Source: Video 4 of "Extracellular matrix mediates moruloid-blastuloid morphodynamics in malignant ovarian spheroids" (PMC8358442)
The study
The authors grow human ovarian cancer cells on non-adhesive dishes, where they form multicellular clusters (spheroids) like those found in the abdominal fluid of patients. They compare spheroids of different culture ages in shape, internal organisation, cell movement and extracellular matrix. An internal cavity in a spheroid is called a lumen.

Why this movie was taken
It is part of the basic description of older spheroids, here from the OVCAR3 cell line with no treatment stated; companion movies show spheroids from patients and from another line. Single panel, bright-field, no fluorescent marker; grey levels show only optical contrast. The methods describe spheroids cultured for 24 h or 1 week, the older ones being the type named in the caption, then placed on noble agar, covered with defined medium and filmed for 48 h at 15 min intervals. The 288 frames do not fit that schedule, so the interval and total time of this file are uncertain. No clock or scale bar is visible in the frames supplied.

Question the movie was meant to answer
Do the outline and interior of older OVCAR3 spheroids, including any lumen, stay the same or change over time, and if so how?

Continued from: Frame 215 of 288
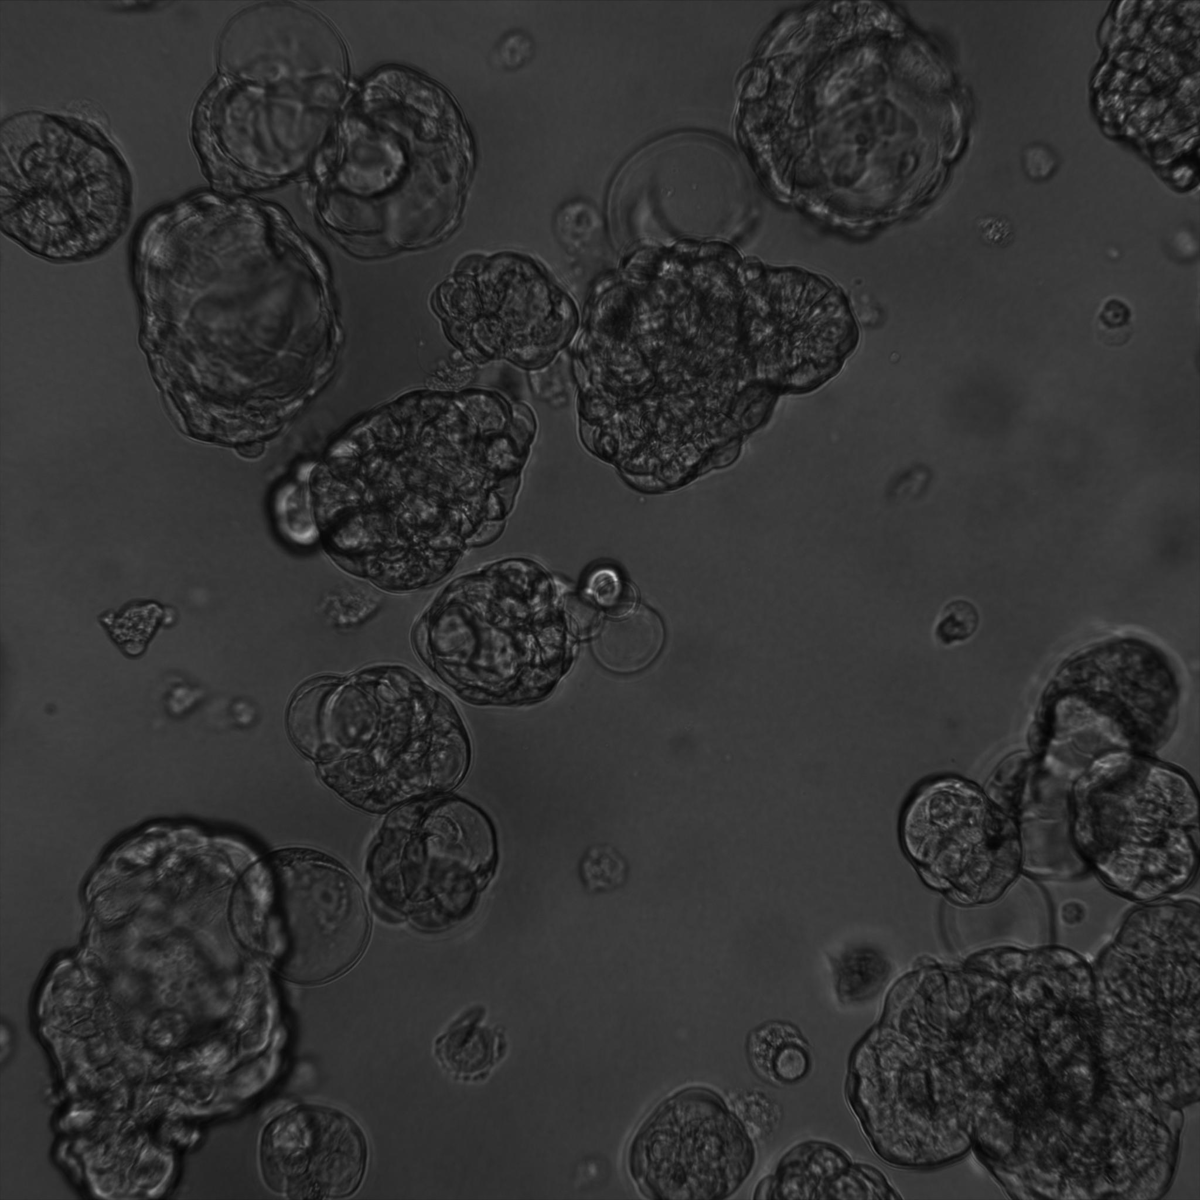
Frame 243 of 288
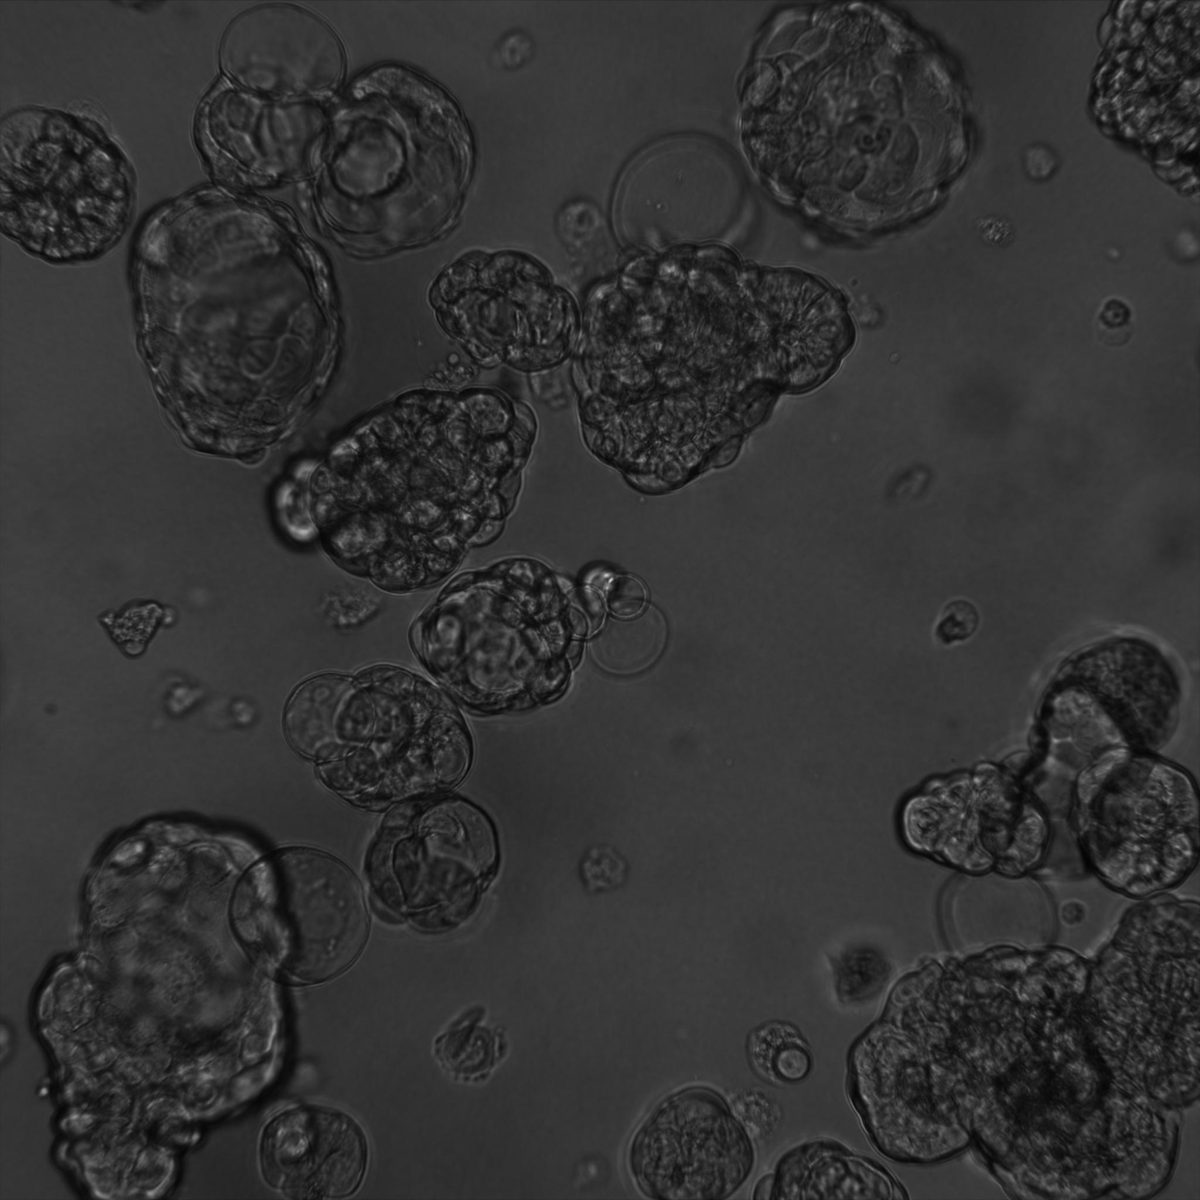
The central spheroid's regained lumen proves durable over many samples, so its wall probably sealed well enough to hold secreted fluid. The pocket that opened after its collapse broadens until it fills most of the interior, pressing bulging cells into a thin rim on one side. In the last few samples it slips back by a few percent and the surface turns bumpier, perhaps a small leak, but it still ends somewhat larger than it began.

The outermost chain spheroid, which had been rounding up, changes abruptly at the end: its smooth outline gives way to lobes of bulging cells, probably another leak, although it is also turning. The small spheroid beside the triangular aggregate runs a shorter cycle, opening a clear compartment early and then losing it to crowding cells, leaving a small central clearing. The large oval one grows by only a few percent in length and width.

In the once-collapsed upper-left neighbour, a round compartment enlarges inside a steady outline. That could be a growing vacuole or local lumen, and shows that compartments can change without the whole spheroid swelling.

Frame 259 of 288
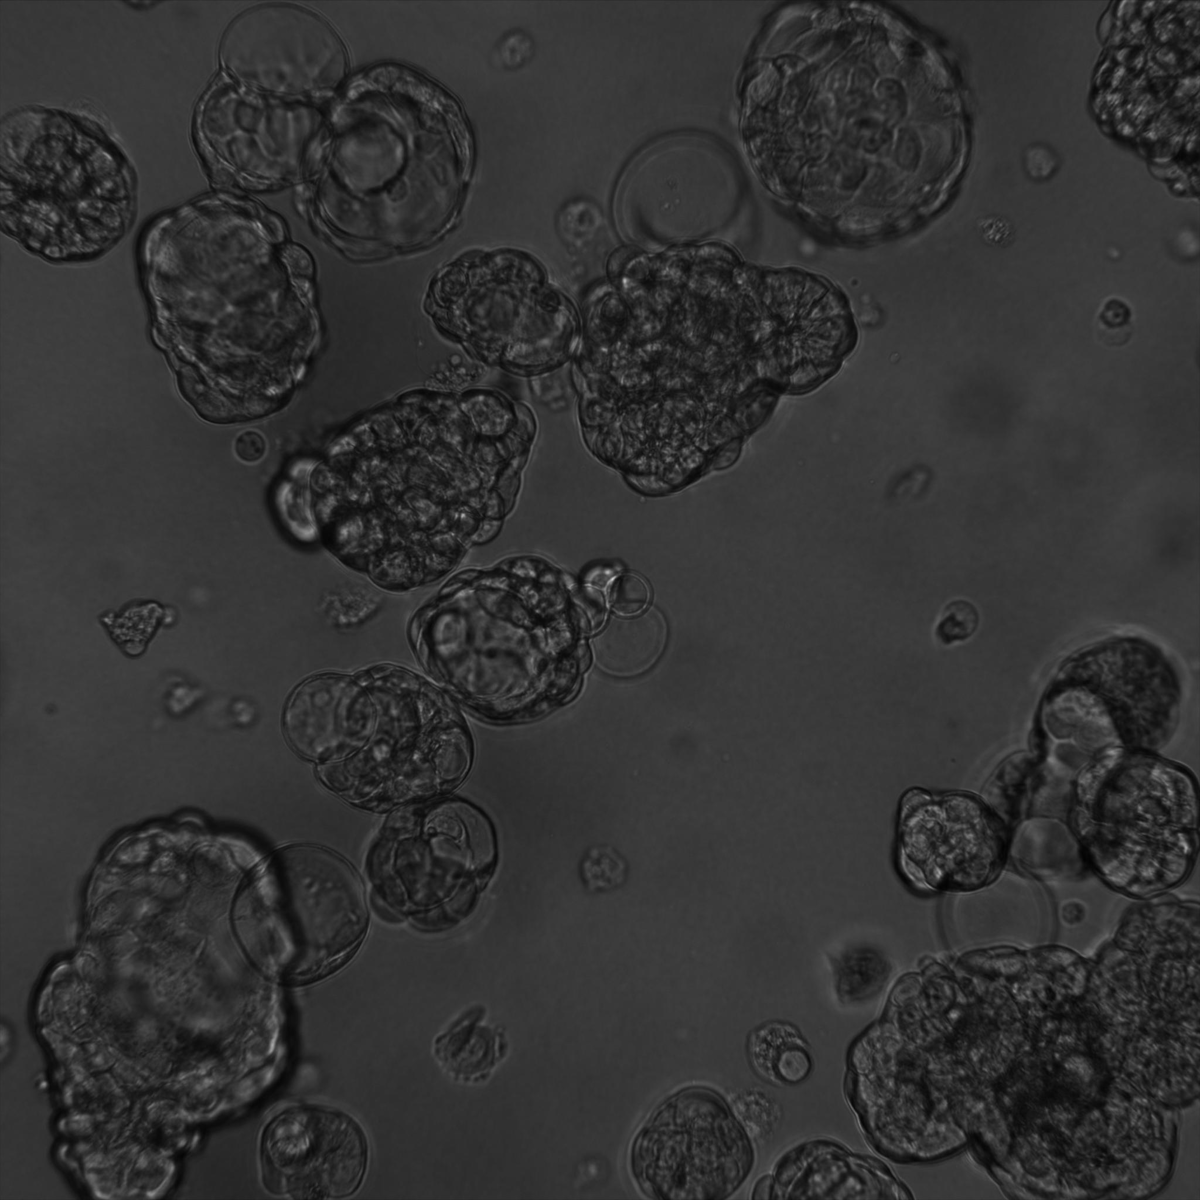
The large oval spheroid, filling slowly for a long stretch, fails again. It holds its outline at first, then between two neighbouring samples loses about a tenth of its length and somewhat less of its width, a smaller recoil than its deepest collapse. The stretched wall cells bulge around a smaller, partitioned cavity; the body then shortens slightly more, and there is no clear refilling yet. A small rounded cell or dead-cell remnant is left where its lower tip had been. It was already sitting at that tip before the wall gave way and stayed put as the wall recoiled, so it was probably a loosely attached cell or remnant rather than something expelled through the breach.

The outermost chain spheroid, already collapsed, behaves differently: over several samples its separate lobes draw into one compact ball. Contractile tension and stronger junctions could compact it, though turning end-on could also shorten its outline. As it draws back, a clear compartment beside the chain becomes more visible.

The central spheroid regains its slight loss and enlarges a little, and the small spheroid beside the triangular aggregate reopens a clear compartment, so filling continues locally.

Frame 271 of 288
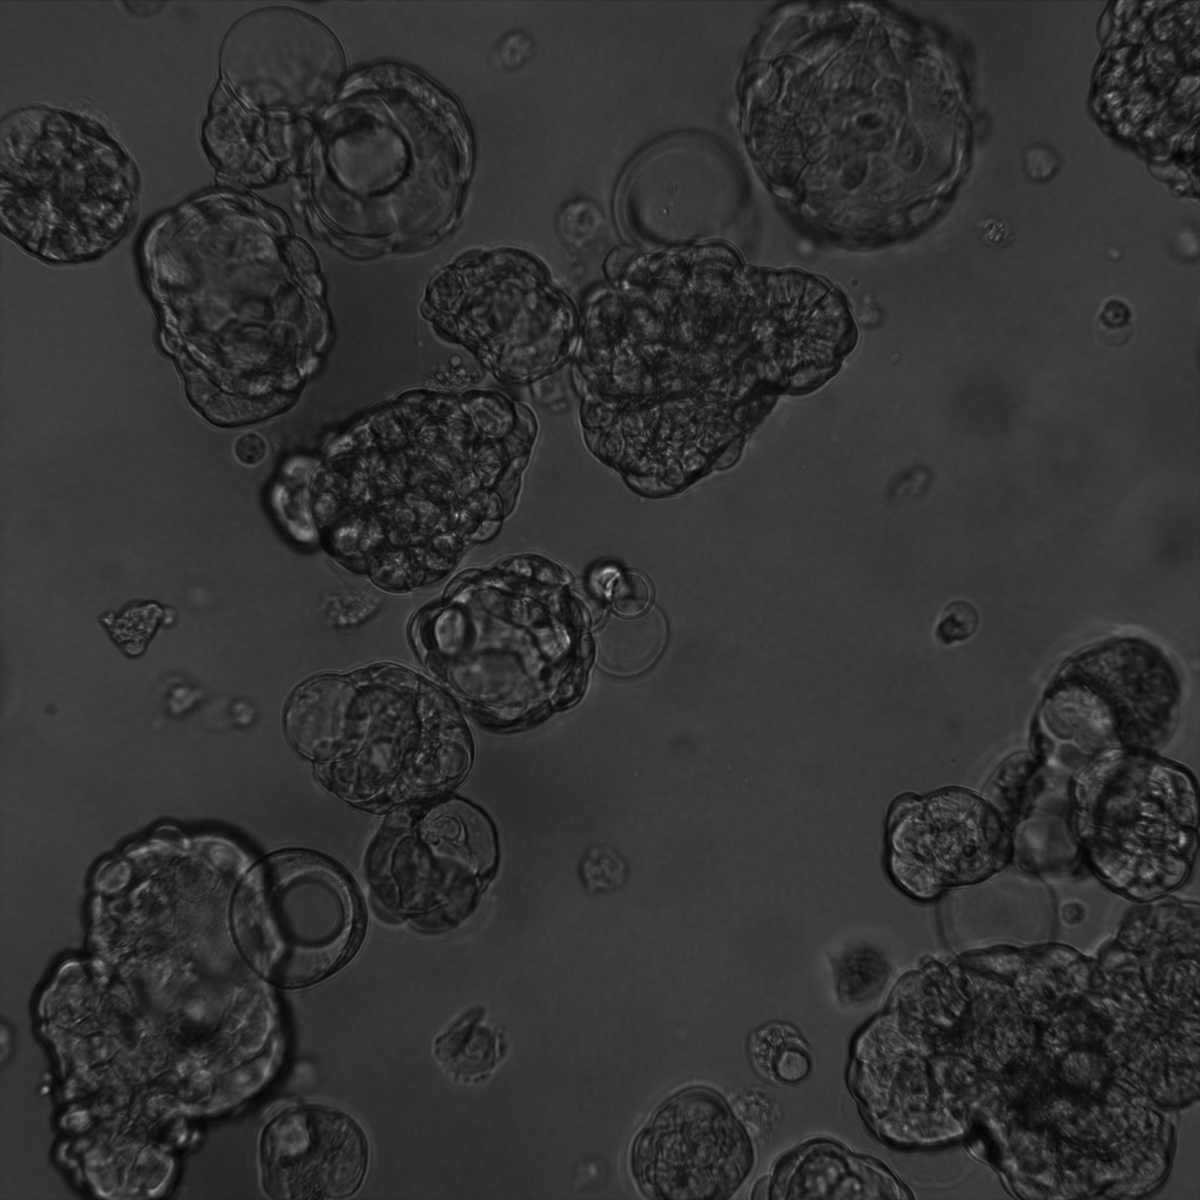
Two lumens fail within a few samples of each other. First, the large lower cluster, inflated over a long stretch, abruptly loses about a twentieth of its outline area as its upper wall pulls inward and turns bumpier, then begins to regain it. Soon after, the spheroid under the upper-left thin-walled sphere, inflated through its partner's earlier collapse, empties: between neighbouring samples its smooth body shrinks to a knot of bulging cells, losing over a third of its width. A wall breach followed by tension-driven recoil is likely. Its partner and the sphere above keep their size, so the three probably do not share a lumen.

In the thin-walled sphere on the large lower cluster, a sharply bounded clear space reappears, then shrinks steadily as the granular ring around it thickens within an almost unchanged outline. This supports a vacuole losing fluid to surrounding cytoplasm; rotation could reveal a ring but less easily shrink it. The earlier granular view may therefore have been thin cytoplasm stretched over a large vacuole, rather than a lost clear space.

The large oval spheroid widens by a few percent and the outermost chain spheroid also widens, suggesting that both are beginning to refill.

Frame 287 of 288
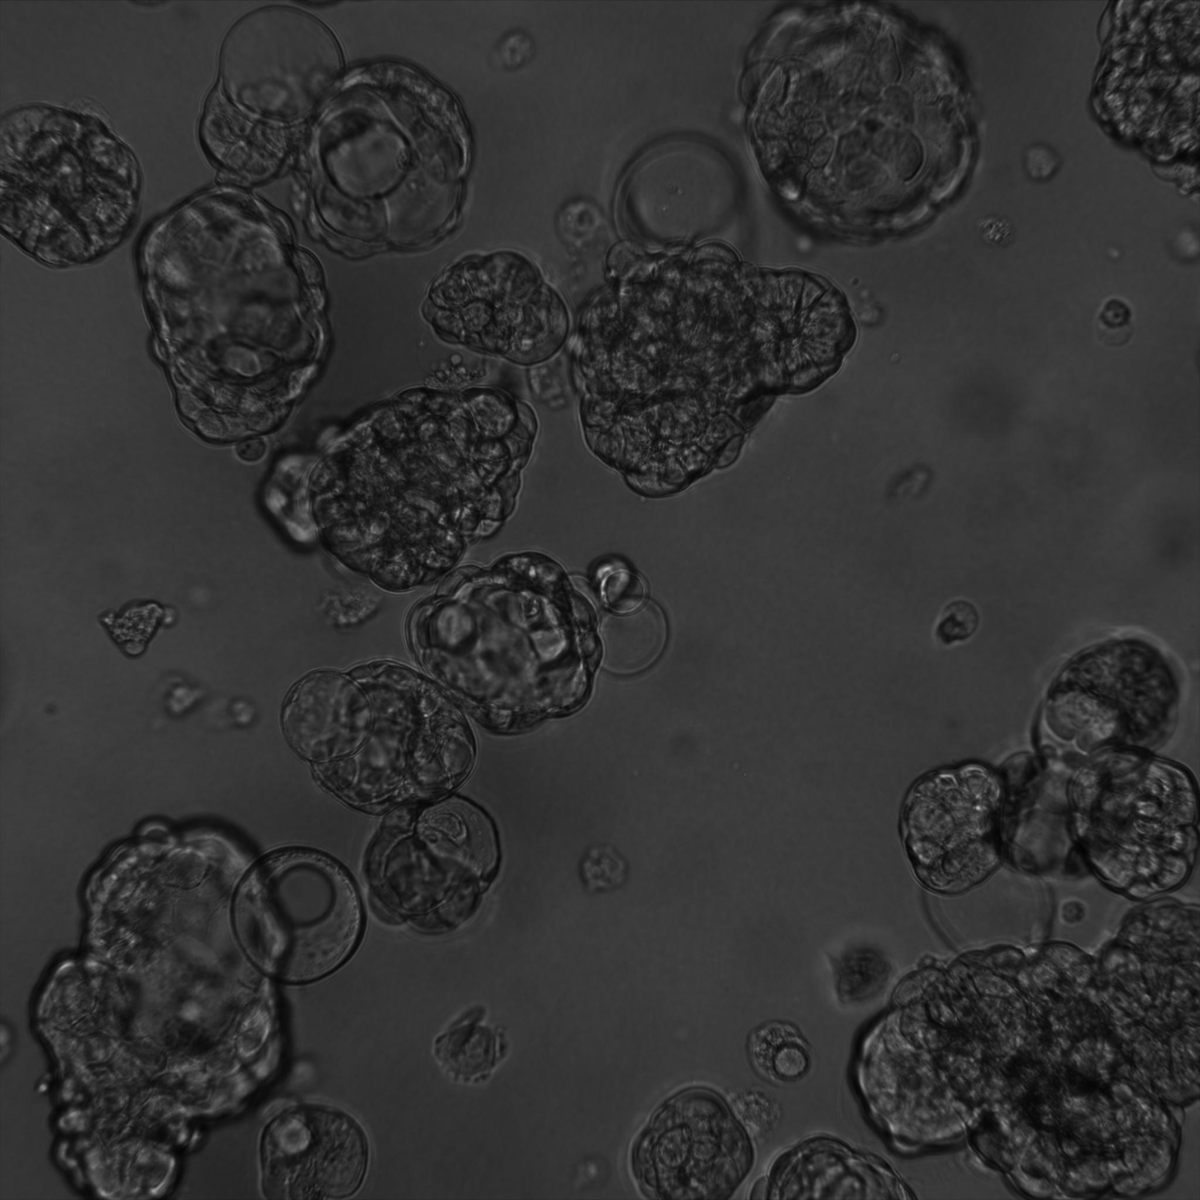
The spheroids are still being remodelled as the movie nears its end, with filling and emptying out of step. The large oval spheroid lengthens by nearly a tenth and reaches the loose body left by its last collapse, so its wall probably holds fluid again, although its bumpier lower end suggests incomplete stretch. The knot under the upper-left thin-walled sphere regains smooth-rimmed lobes, an early sign of recovery. The small spheroid beside the triangular aggregate keeps growing until the last two samples, then loses nearly a tenth of its area as its thin-walled clear compartment draws in, another abrupt partial emptying.

The outermost chain spheroid swings round, lengthening in one direction while narrowing in the other, which looks like turning and cell rearrangement more than volume change; the widening I read as refilling may have been rotation too. The pale sphere below it widens late by about a tenth, although more of it is now uncovered.

In the lower thin-walled sphere, the clear space shrinks to little more than half its width and then enlarges again partway, all inside a steady outline. A vacuole that both loses and regains fluid would fit this; rotation alone would less easily change its size.

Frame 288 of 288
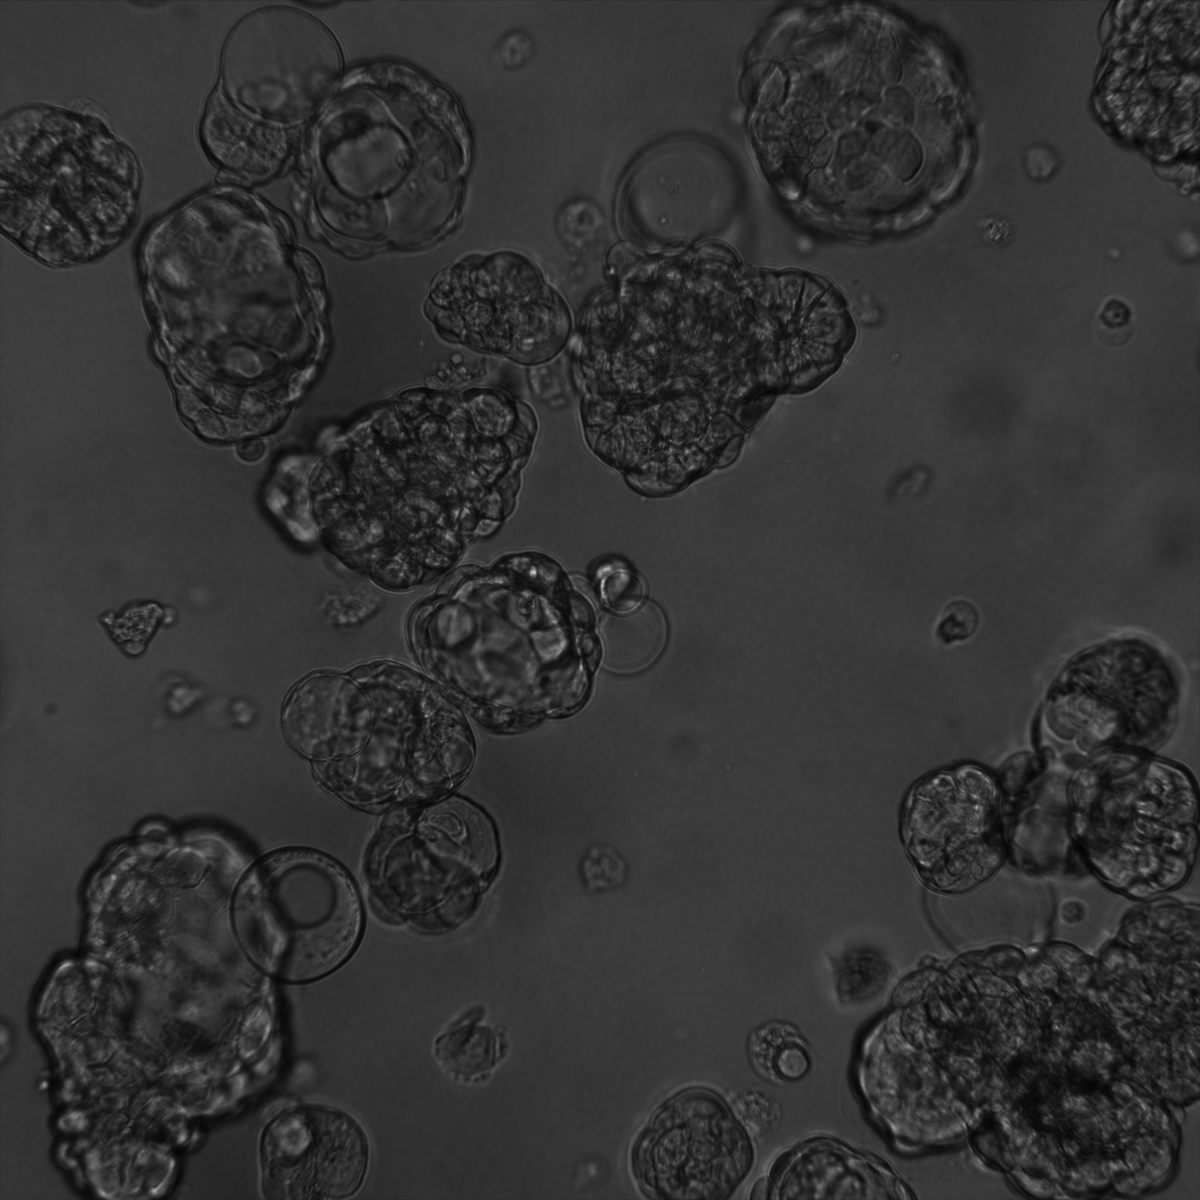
The spheroids neither fill nor empty measurably over this last sampling step, as expected if cavities fill over many samples and only occasionally fail. The large oval spheroid keeps its recovered length against the loose body at its tip, so its wall still holds fluid. The central spheroid also keeps its outline and lumen, and the clear space in the lower thin-walled sphere is no smaller over this step.

Cells still shift locally: inside the outermost chain spheroid, the partitions and the furrow between lobes change within an almost steady outline. That fits the turning and rearrangement proposed before, though slight focus drift could contribute.

The movie therefore ends with spheroids at different stages, some inflated and others compact or recovering, and no shared end state. Repeated slow filling and abrupt loss best explain the large oval one, but secretion, junction failure and contractility remain inferences that bright-field cannot test.

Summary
OVCAR3 spheroids behave as small epithelial pumps: a cohesive wall encloses fluid, the cavity fills over many samples, and it often empties within one to three. Ion-driven secretion, junction failure and contractile recoil probably explain this, but none is directly visible. Dye-filled OVCAR3 spheroids elsewhere lose lumen fluid at collapse (PMC12590526), and their cavities depend on a matrix coat (PMC11949850). The frame interval is uncertain, so times are frame numbers.

The large oval spheroid deflates at frames 28–29, 49–51, 114–116, 120–122, 145–146 (slightly) and 248–249, regaining size after most losses; one refill gained over half its projected area across about 63 frames, after a loss that took two. Its upper-right neighbour collapses at 104–106, starts growing within a sample or two and is hollow again by 215. The central spheroid stays taut until it collapses at 188–191, then opens a new clear pocket by 215. The big upper cluster is compact at 89 but round and hollow by 215 and 288. The large lower cluster loses a little over frames 126–138 and again at 265–266. Some losses are slower (frames 1–7). Neighbours act out of step, favouring local control over a shared osmotic change.

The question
The movie answers the descriptive question clearly: many outlines and interiors change, and for several spheroids the change is reversible. Slow expansion alternates with abrupt shrinkage, while smooth rims become bulging cells and then smooth again. Frames 89, 123 and 215 show this in the large oval spheroid and its upper-right neighbour; 123, 195, 215 and 288 show collapse and partial recovery of the central one. The companion movie of another line shows similar swelling and shrinking, so this is not peculiar to one field. Not all take part: the solid triangular aggregate drifts down by about a tenth in area without cycling.

The movie answers how this happens only partly. No breach, fluid flow or tension is visible, rotation, focus or brief brightness steps (frames 118–122) can mimic some internal changes, and true rates need the frame interval.

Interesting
1. The thin-walled sphere on the large lower cluster contains a clear space that shrinks, enlarges, fades from view, reappears, shrinks and enlarges again within a steady outline (123, 180, 215, 271, 279, 288), with granules and a nucleus-like body at 215. It may be one giant vacuolated cell; moderately sure. Test with membrane, nuclear and dextran dyes in confocal sections.

2. The right lobe of the triangular aggregate keeps a radial, rosette-like cell arrangement without an obvious lumen (89–288). Its cells may be polarised but unable to secrete, or may leak continuously; low confidence. Stain for ZO-1, podocalyxin and F-actin, then stimulate secretion with forskolin.

3. A small body sits at the large oval spheroid's lower tip at 89, 123 and 215, moving with the shrinking wall, and is left behind only when the wall recoils at 248–250. It was probably an attached cell or remnant rather than something the last breach expelled. Moderately sure. Test with a viability dye and faster imaging, adding luminal dye to locate leaks.

